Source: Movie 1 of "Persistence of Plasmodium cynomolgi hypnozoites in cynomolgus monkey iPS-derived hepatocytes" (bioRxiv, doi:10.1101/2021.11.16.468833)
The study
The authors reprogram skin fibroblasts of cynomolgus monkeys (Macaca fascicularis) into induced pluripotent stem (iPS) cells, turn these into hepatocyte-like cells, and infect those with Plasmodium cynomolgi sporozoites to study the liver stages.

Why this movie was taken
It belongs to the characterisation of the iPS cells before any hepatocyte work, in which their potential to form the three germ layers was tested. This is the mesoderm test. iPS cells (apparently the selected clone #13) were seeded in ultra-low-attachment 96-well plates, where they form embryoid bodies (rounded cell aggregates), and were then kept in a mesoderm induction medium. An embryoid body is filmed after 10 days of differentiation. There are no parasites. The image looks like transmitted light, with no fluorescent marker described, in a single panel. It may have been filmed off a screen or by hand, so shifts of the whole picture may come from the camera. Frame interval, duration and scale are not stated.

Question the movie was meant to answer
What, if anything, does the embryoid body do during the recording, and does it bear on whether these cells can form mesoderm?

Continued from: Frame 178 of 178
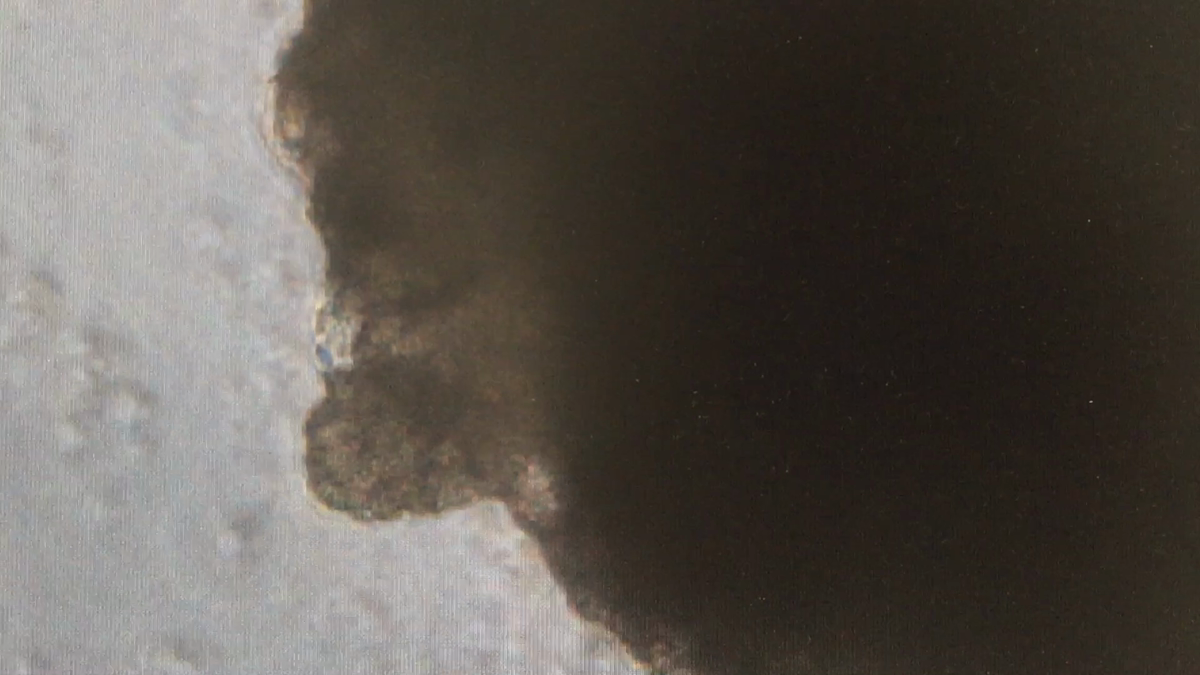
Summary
After ten days in mesoderm medium, the embryoid body is a thick tissue that beats spontaneously, three times, in the same sequence. The whole margin first shifts slightly (frames 30, 86 and 144–147). The marginal lobe is then drawn toward the core by about 6% of its width (frames 35, 91 and 150–152), sharpening the cleft beneath it. About three frames later the whole visible margin, upper rim included, starts sliding along itself, reaching about 5% of the lobe's width. The lobe recoils (41–44, 97–100 and 157–160) while this displacement is largest, and the body then returns as a unit (from 47, 103 and 163), ending in a slow decay over some 20 frames. The particles in the medium share none of this.

Electrically coupled, cardiomyocyte-like cells probably drive it. In such cells elsewhere, spontaneous depolarisation admits calcium, myosin shortens the sarcomeres, and calcium clearance lets stretched tissue recoil. Beats come about 56 and 60 frames apart, 30 to 32 per minute if the movie runs at 30 frames a second, which is not stated. That lies within the 12 to 66 per minute reported for single human iPS-cell-derived cardiomyocytes (PMC3984432). Stepped motion, probably from a filmed screen, limits timing to two or three frames.

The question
The movie clearly answers what the embryoid body does: it contracts three times, reversibly and with the same pattern. Inward pulls at frames 35, 91 and 150–152, lobe recoils at 41–44, 97–100 and 157–160, and whole-margin returns from 47, 103 and 163 show this. Movement relative to the particles rules out camera motion, and movement of the lobe relative to the rim shows real deformation.

It only partly answers whether the cells can form mesoderm. Spontaneous, repeated beating is best explained by cardiomyocytes, and cynomolgus iPS cells in other work gave contracting cells after about ten days of cardiac differentiation (PMC10969578). Skeletal or smooth muscle would usually be mesodermal too, so the movie supports mesoderm potential. It does not establish cell identity, the fraction of cells differentiated, reproducibility across bodies or true beat rate.

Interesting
1. Each beat has two parts: a local pull on the lobe, then a displacement of the whole margin that outlasts it. The order is fairly certain; the cause is not. Separate groups of contractile cells could fire in turn, or the unattached body could be rocked by one group. Calcium imaging of whole bodies, free and embedded in gel, then cardiac troponin T staining of sections, would separate these.

2. A shift of about 1% of the lobe's width precedes every pull by two to eight frames. It may mark contraction starting out of sight and spreading to the lobe. Confidence is moderate for the shift and low for its cause; voltage or calcium imaging at high speed could trace the origin.

3. The beat interval went from about 56 to 60 frames, barely beyond the timing error, while recoil followed the pull by a similar delay each time. The first frames also show a fading settling like the tail of a beat, which would put an earlier contraction about 55 frames before the first one seen. Confidence is low for both. Long recordings at a known frame rate, with and without an If blocker such as ivabradine, would test how regular the pacing is.

